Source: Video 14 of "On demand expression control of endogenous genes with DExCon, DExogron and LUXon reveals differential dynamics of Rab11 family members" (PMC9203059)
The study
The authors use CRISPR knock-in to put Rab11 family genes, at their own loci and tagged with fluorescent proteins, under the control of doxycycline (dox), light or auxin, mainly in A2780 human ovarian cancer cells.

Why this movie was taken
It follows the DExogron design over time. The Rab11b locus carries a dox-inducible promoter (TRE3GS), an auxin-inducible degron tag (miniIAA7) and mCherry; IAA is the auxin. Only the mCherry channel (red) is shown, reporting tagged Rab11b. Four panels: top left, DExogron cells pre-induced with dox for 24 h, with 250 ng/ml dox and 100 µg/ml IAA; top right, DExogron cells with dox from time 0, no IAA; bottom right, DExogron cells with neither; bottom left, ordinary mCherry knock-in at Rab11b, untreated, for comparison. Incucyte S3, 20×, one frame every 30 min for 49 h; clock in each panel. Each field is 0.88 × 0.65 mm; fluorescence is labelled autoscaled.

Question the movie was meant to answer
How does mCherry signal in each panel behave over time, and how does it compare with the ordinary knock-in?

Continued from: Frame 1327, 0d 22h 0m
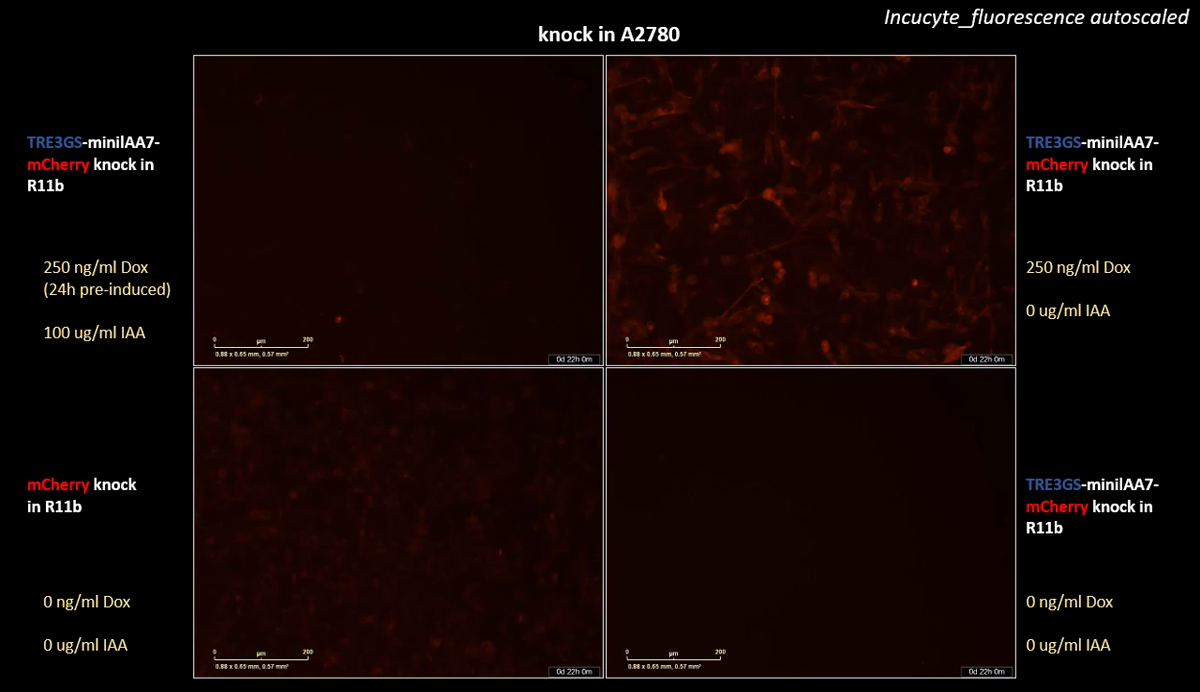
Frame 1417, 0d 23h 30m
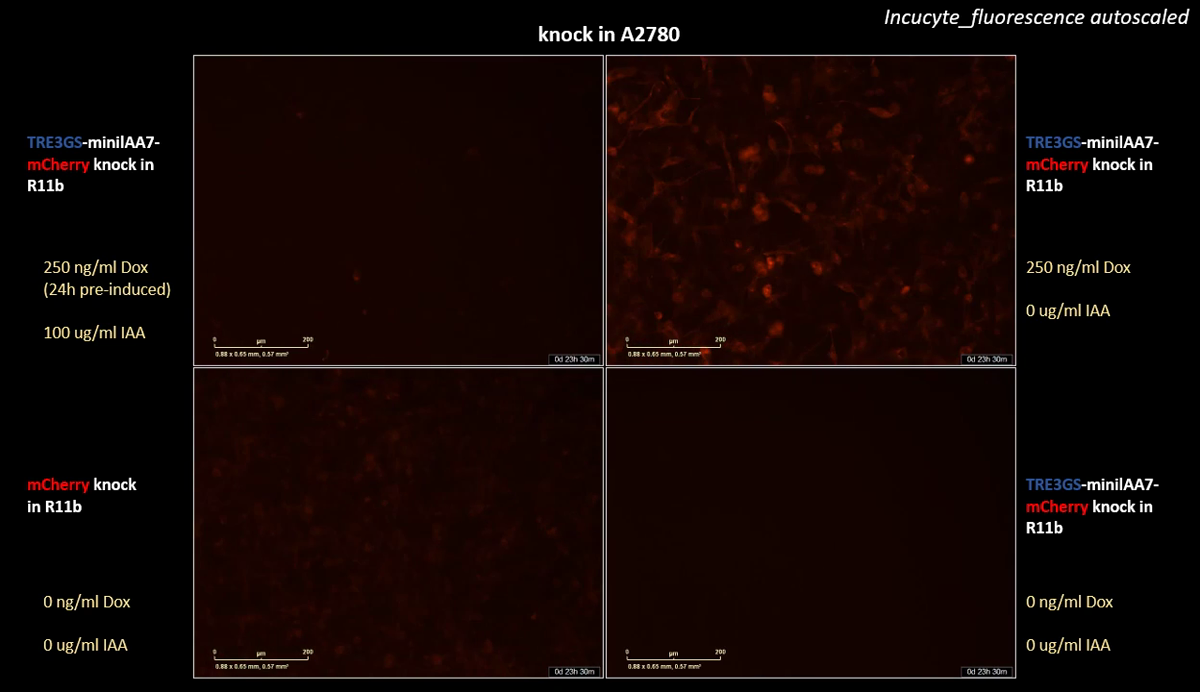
Rab11b accumulation in the dox-treated cells is starting to slow. Average mCherry rises only a few percent over these 90 minutes, less than in earlier intervals of similar length, as expected when degradation and dilution, which grow with the pool, catch up with synthesis. Individual cells reshape quickly around that average. Near mid-field, a chain of cells or one branched cell loses its long process by 22.5 h and becomes a tight cluster of rounded bodies by 23 h. Elsewhere a process over 100 µm long bends, then is mostly lost from view by 23.5 h. Retraction would gather Rab11b into thicker bodies, so the bright clusters need not mean new synthesis. Some may be mitotic cells or daughters, but no division is resolved.

With IAA, spread cells stay almost empty despite continued dox. The compact residue travels nearly 100 µm in 90 minutes, in steps of about 20 to 50 µm. This fits a motile cell or debris carried by one, though passive drift is possible. It dims to about half, so clearance is probable but slow.

Knock-in cells stay dim and uninduced cells dark.

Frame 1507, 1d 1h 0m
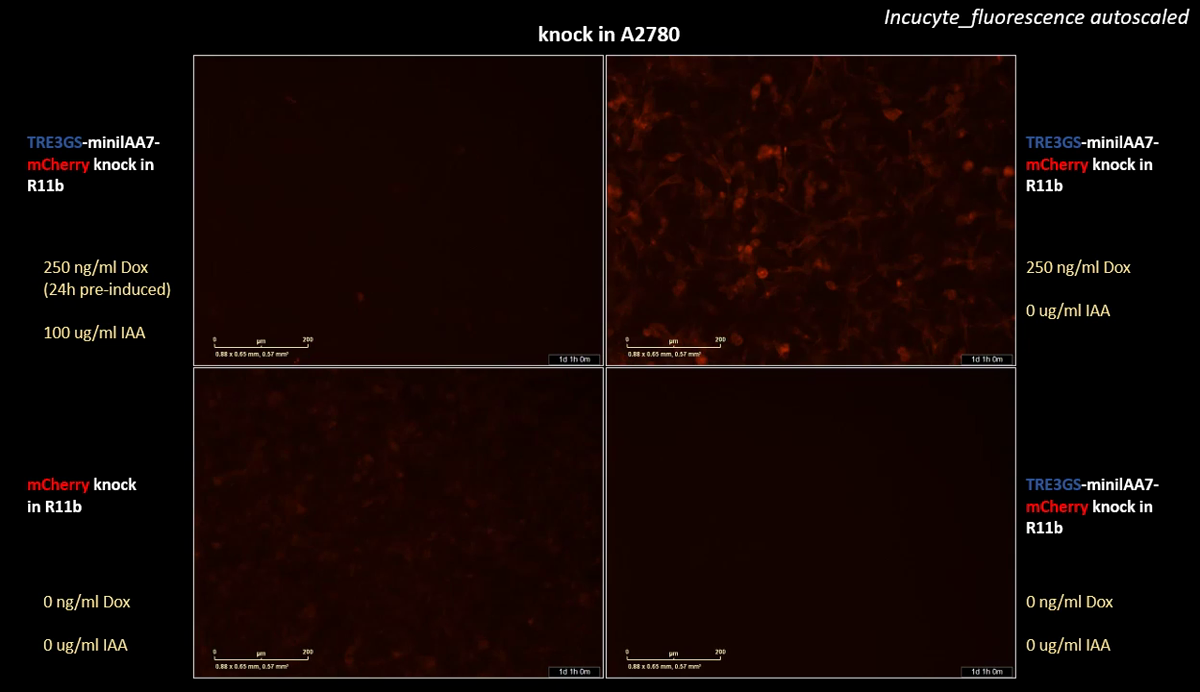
Dox-treated cells have now had the same 24 h induction the IAA arm received before filming. Their mCherry rises by about 6% over these 90 minutes and reaches roughly 85–90% of the total the pre-induced cells showed at time zero, still varying widely from cell to cell. The two inductions therefore agree well, but Rab11b is still creeping upward, so 24 h of dox is close to, not at, a balance point.

Cells keep reshaping around that level. One group of spread cells fans out several branched, Rab11b-rich processes by 24.5 h, then loses much of the fan by 25 h. A thin, bent process near mid-field likewise shows at 24.5 h and is largely gone 30 minutes later. One bright cell stays round from about 24 h through 25 h; mitosis is possible, but no cleavage is seen.

With IAA, spread cells stay depleted. A faint residue persists, shifting only about 45 µm, mostly after 24 h, so residue movement is not always fast or steady. Knock-in cells remain dim, and uninduced cells dark.

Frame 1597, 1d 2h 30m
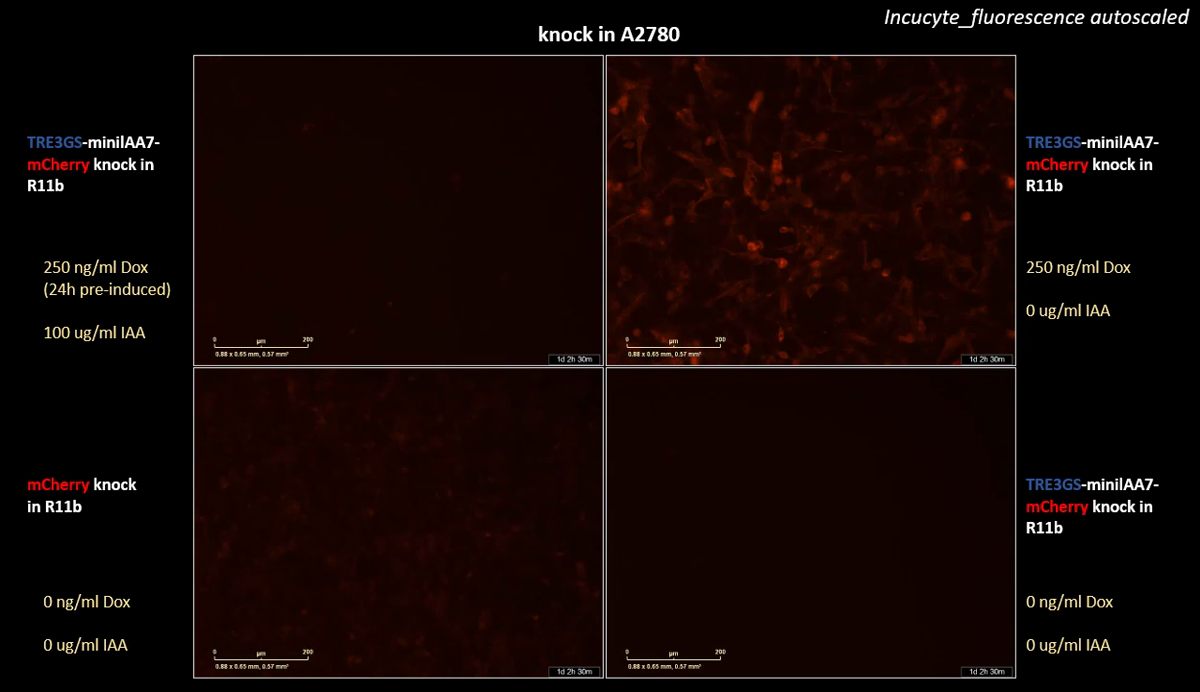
Dox-treated cells gain Rab11b only slowly now: mCherry rises by about 3% over these 90 minutes, so synthesis barely exceeds loss. What changes most is cell shape. A tight mid-field cluster of rounded, Rab11b-rich bodies gives way by 25.5 h to elongated cells with processes, and nearby cells extend long branches that are still present, though rearranged, at 26.5 h. Conversely, a wedge-shaped cell draws into a compact, bright body by 25.5–26 h, then no longer stands out at 26.5 h. Such reversals fit rounding and respreading during migration better than bursts of synthesis. The round cell I flagged as possibly mitotic stays single, becomes smaller by 25.5 h, trails a thin process by 26 h and shifts roughly 50 µm, with no daughters resolved. It is therefore alive and motile, and mitosis during this interval looks unlikely.

With IAA, spread cells stay depleted. The residue, if the same one, has shifted about 65 µm and is now very faint, consistent with slow clearance. Knock-in cells remain dim and uninduced cells dark.

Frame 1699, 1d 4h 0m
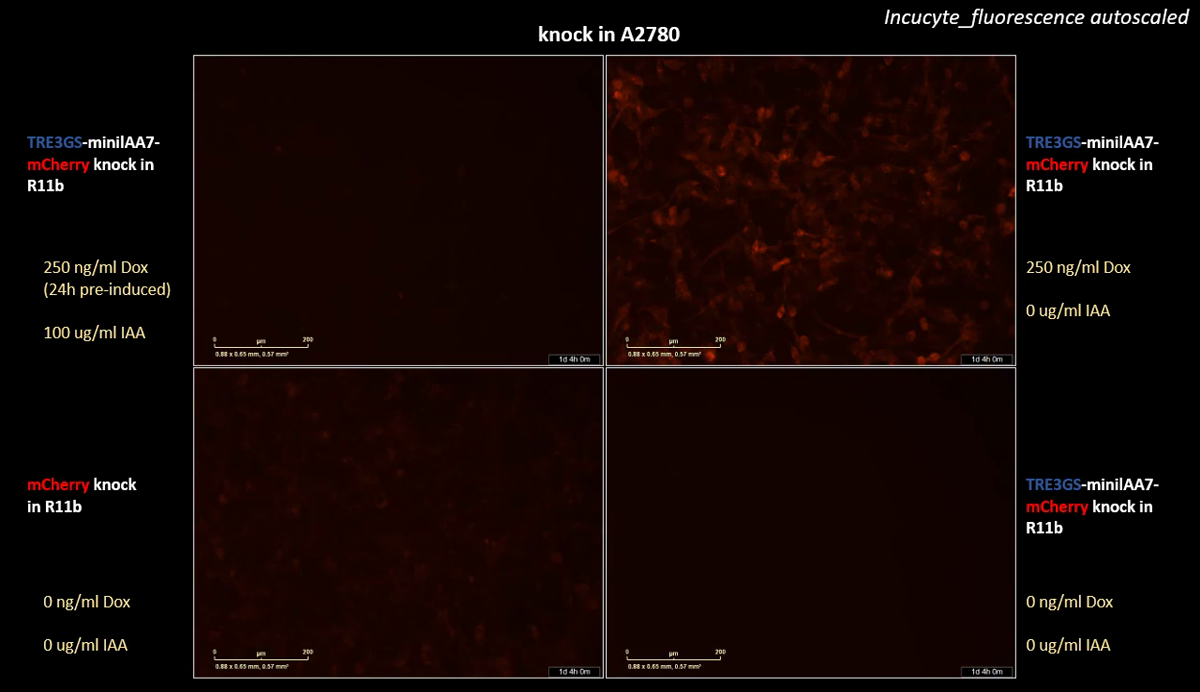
Rab11b in the dox-treated cells is levelling off. mCherry rises by only about 3% over 90 minutes, so continued synthesis is now almost balanced by turnover and dilution.

The best division candidate so far is a compact, Rab11b-rich cell near mid-field, apparently the same one that was round at 24–25 h and then crept along with a trailing process. It rounds into a smooth, bright body about 20 µm across by 27.5 h, then becomes a short bar about 40 µm long by 28 h. That speed fits a mitotic cell elongating and starting to split, and the bar may be two daughters still touching. No furrow is resolved, however, so respreading remains possible. My doubt about mitosis thus held only for the preceding hours. A second cell, toward the upper edge of the field, is also round at 27.5 h and is replaced at 28 h by a dimmer, paired shape, but a neighbour already touched it. Spread cells nearby rearrange their long processes.

With IAA, spread cells remain depleted despite dox. Only very faint specks are left, too weak to track confidently. Knock-in cells remain dim and uninduced cells dark.

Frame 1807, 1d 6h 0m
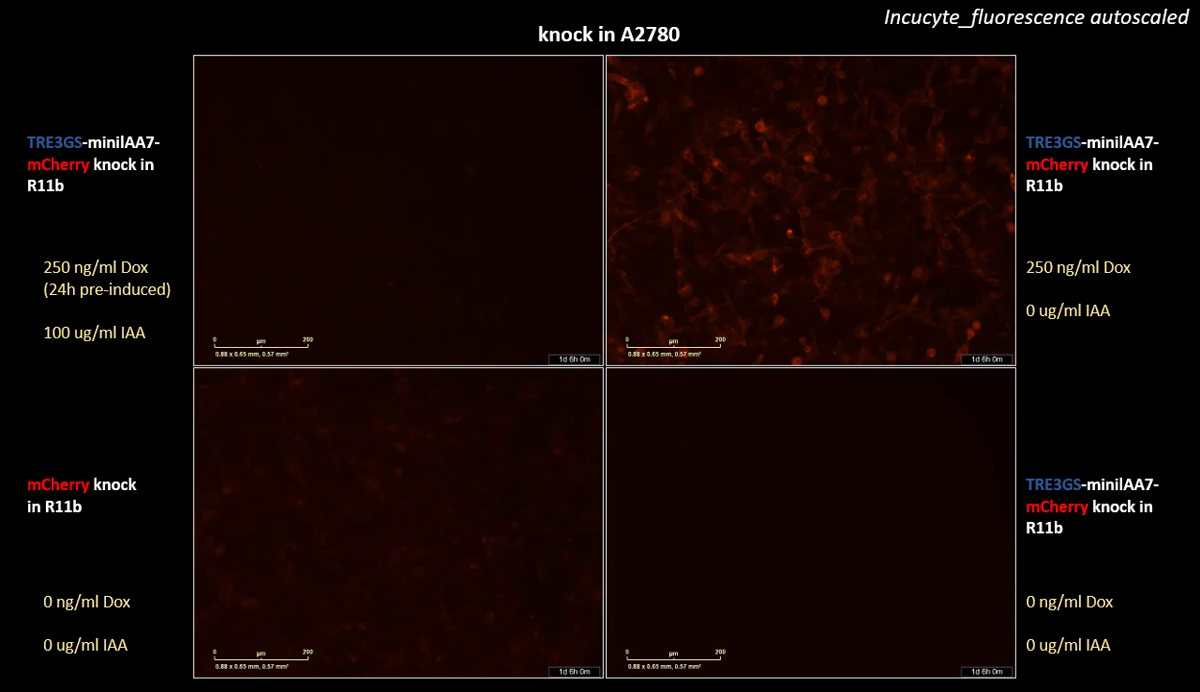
Dox-driven accumulation of Rab11b has stopped. mCherry stays within about 2% of its 28 h level over these two hours, so synthesis and loss are now matched for the population, while the cells reshape and probably divide.

The division candidate near mid-field now looks stronger. The short bar at 28 h gives way by 28.5 h to what looks like two touching, rounded bodies of similar mCherry, still paired at 29 h, as expected if daughters inherit roughly equal shares of Rab11b. Their later fates are hard to follow, and no furrow was resolved. Nearby, a body about 15 µm across is unusually bright by 30 h. It could be another cell rounding for mitosis or a shrinking, dying cell, since either would concentrate Rab11b.

A large fan-shaped cell or group near the field corner stays spread from 28.5 to 29.5 h, then draws into a compact cluster by 30 h, so retraction can be quick.

With IAA, even the faint specks have almost vanished, so destruction still holds against dox. Knock-in cells stay dim and uninduced cells dark.

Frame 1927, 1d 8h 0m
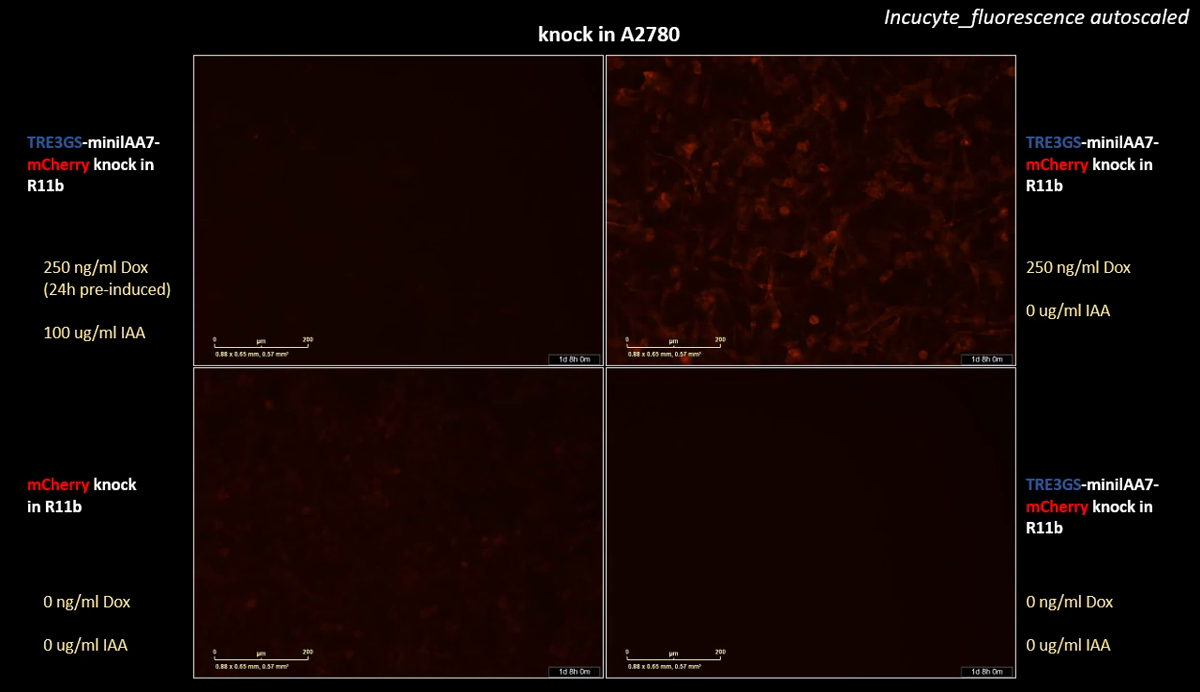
Rab11b in the dox-treated cells has begun to slip: mCherry falls by about 4% over two hours while the degron-free knock-in level does not, so loss now slightly exceeds synthesis. Dilution by division or weakening promoter drive could do this; the movie cannot separate them.

The unusually bright 15 µm body from 30 h dims by 30.5 h, then stays round and shifts roughly 50 µm by 32 h without visible daughters. That weakens mitosis as the explanation. A detached or dying cell is possible, and passing out of focus could explain the dimming. Another cell, lower in the field, also stays round for about 1.5 h, with Rab11b around a darker centre. No daughters appear, so its state remains open.

Elsewhere, a compact cell gives out long, opposed processes by 31 h, then becomes a fainter, lobed group by 32 h. The corner cluster also fades, probably by respreading or leaving the field, so its contraction was transient.

With IAA, a couple of very faint specks are visible again, probably moving residues, but spread cells stay depleted. Knock-in cells remain dim and uninduced cells dark.

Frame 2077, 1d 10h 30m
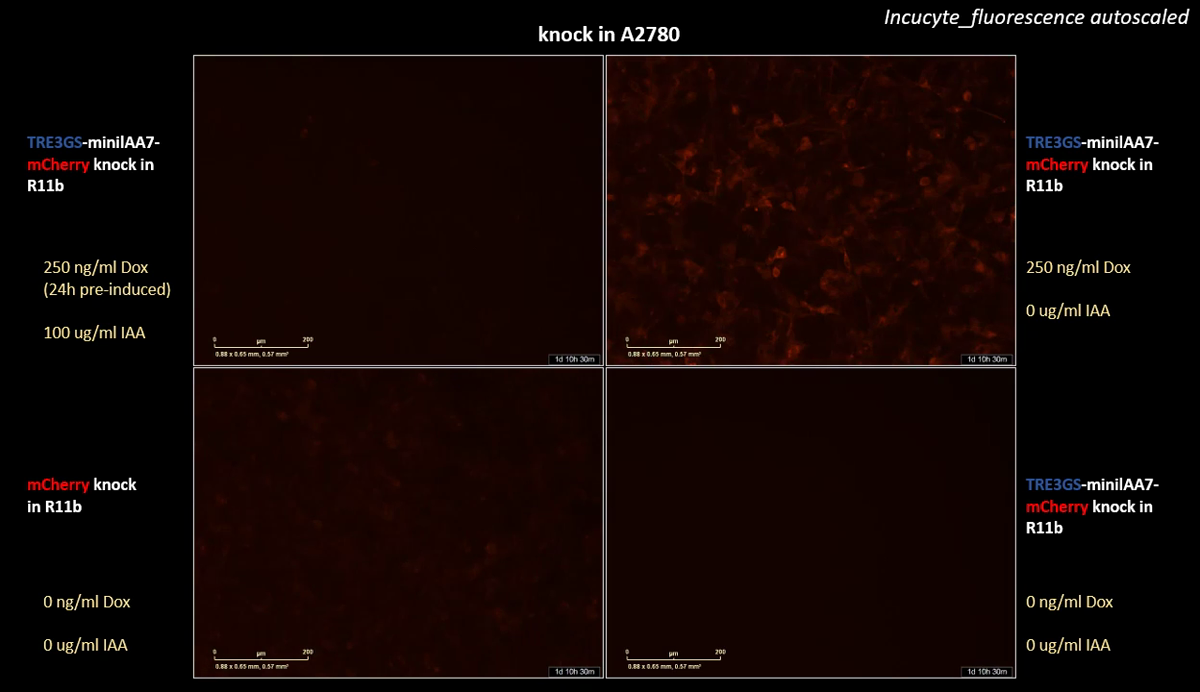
Dox-treated cells lose Rab11b a little faster than they replace it. mCherry falls by about another 3% over these 2.5 hours, whereas total mCherry in the knock-in cells holds or rises slightly, so a shared change of scaling does not explain the fall.

Near mid-field, a Rab11b-rich cell stretches to roughly 120 µm by 32.5 h, then shortens steadily until it is a compact body around a darker, probably nuclear, centre by 34.5 h. It brightens as it contracts, again fitting redistribution of existing Rab11b. The round cell lower in the field stays round until about 33 h, then appears to merge with an elongated shape by 33.5 h and is replaced by a spread cell with processes. If it is the same cell, it was alive and simply respread; a neighbour moving across it is possible, and no daughters are resolved.

With IAA, only faint specks remain, so degradation still holds against dox. Uninduced cells stay dark.

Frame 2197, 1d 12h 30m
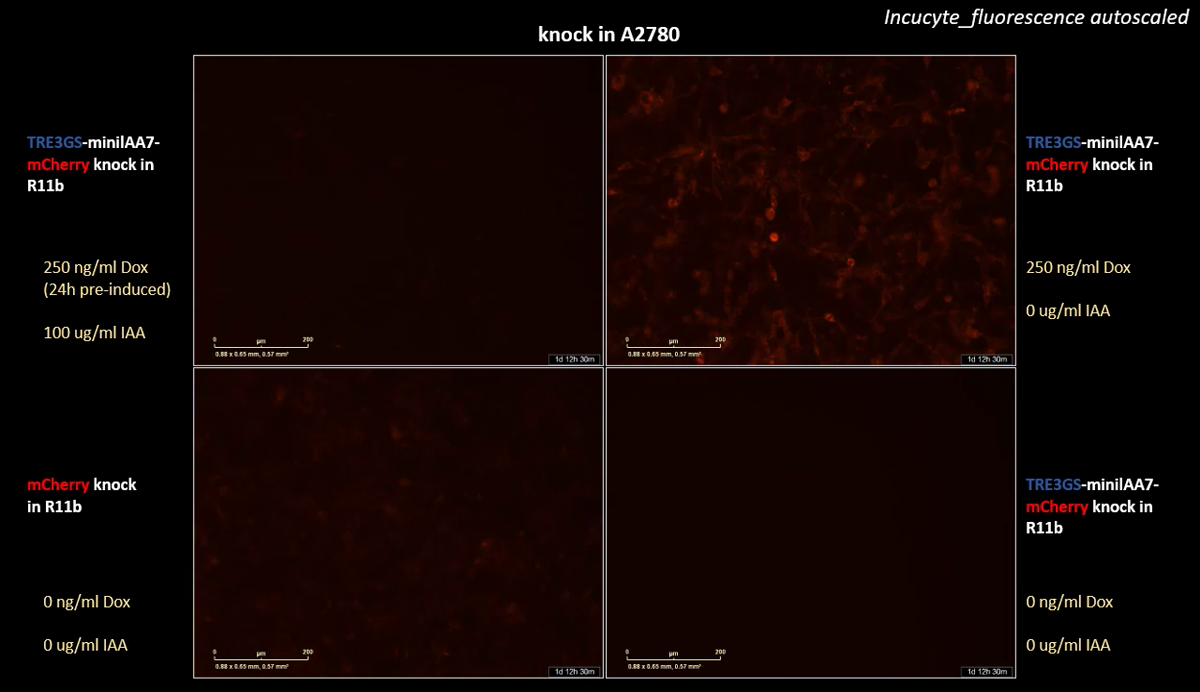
Rab11b in the dox-treated cells keeps drifting down. mCherry falls by about 4% in two hours with no matching fall in the knock-in cells, so loss still slightly exceeds synthesis, although a focus change confined to this field is hard to exclude.

The clearest change is mid-field, where the Rab11b-rich cell that had contracted around a darker centre probably becomes the smooth, very bright body, nearly 20 µm across, seen at 36 h and still round at 36.5 h. Losing the dark centre fits mitotic entry, when nuclear breakdown would let Rab11b spread through the rounded cell, but simple detachment or early death could look similar, and no daughters appear yet. Its rounded neighbour apparently does the opposite, stretching into a thin spindle by 36 h. A wedge-shaped cell farther along also becomes compact and brighter by 36 h. These abrupt local gains, while the population falls, again suggest concentrated existing Rab11b.

With IAA, spread cells remain depleted and only barely visible specks linger. Knock-in cells stay dim, and uninduced cells dark.

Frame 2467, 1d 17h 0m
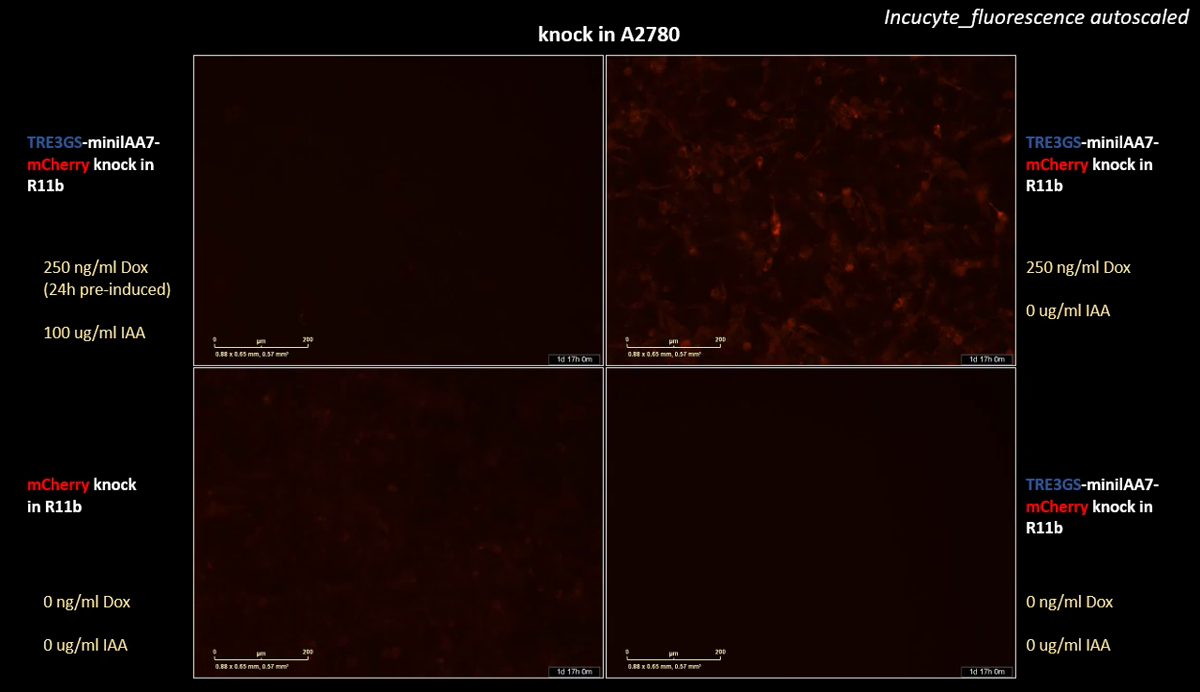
Rab11b in the dox-treated cells continues its slow decline, by about 7% over these 4.5 hours, while the knock-in level holds. A fading dox signal is possible but untested; division would also dilute the pool. Individual cells keep redistributing what they have.

The smooth, bright mid-field body that I suggested was mitotic gives way by 37 h to a dimmer, two-lobed shape about 30 µm long, then to a cluster of bright bodies between about 38 and 40 h. A neighbour just above does much the same: it is smooth and round at 37 h and is replaced by two small, touching bodies at 37.5 h. Division with re-forming nuclei would explain both, but neighbours crowd the spot and no furrow is resolved, so it remains unproven. By 41 h the cluster is replaced by a narrow, elongated form roughly 60 µm long, suggesting that these cells were alive and respreading. Just below it, a spindle-like cell seems to round up by 37 h and stays round until about 40 h, rather long for ordinary mitosis.

With IAA, spread cells remain depleted despite 41 h of continued dox, with only a trace of signal. Knock-in cells stay dim, and uninduced cells dark.

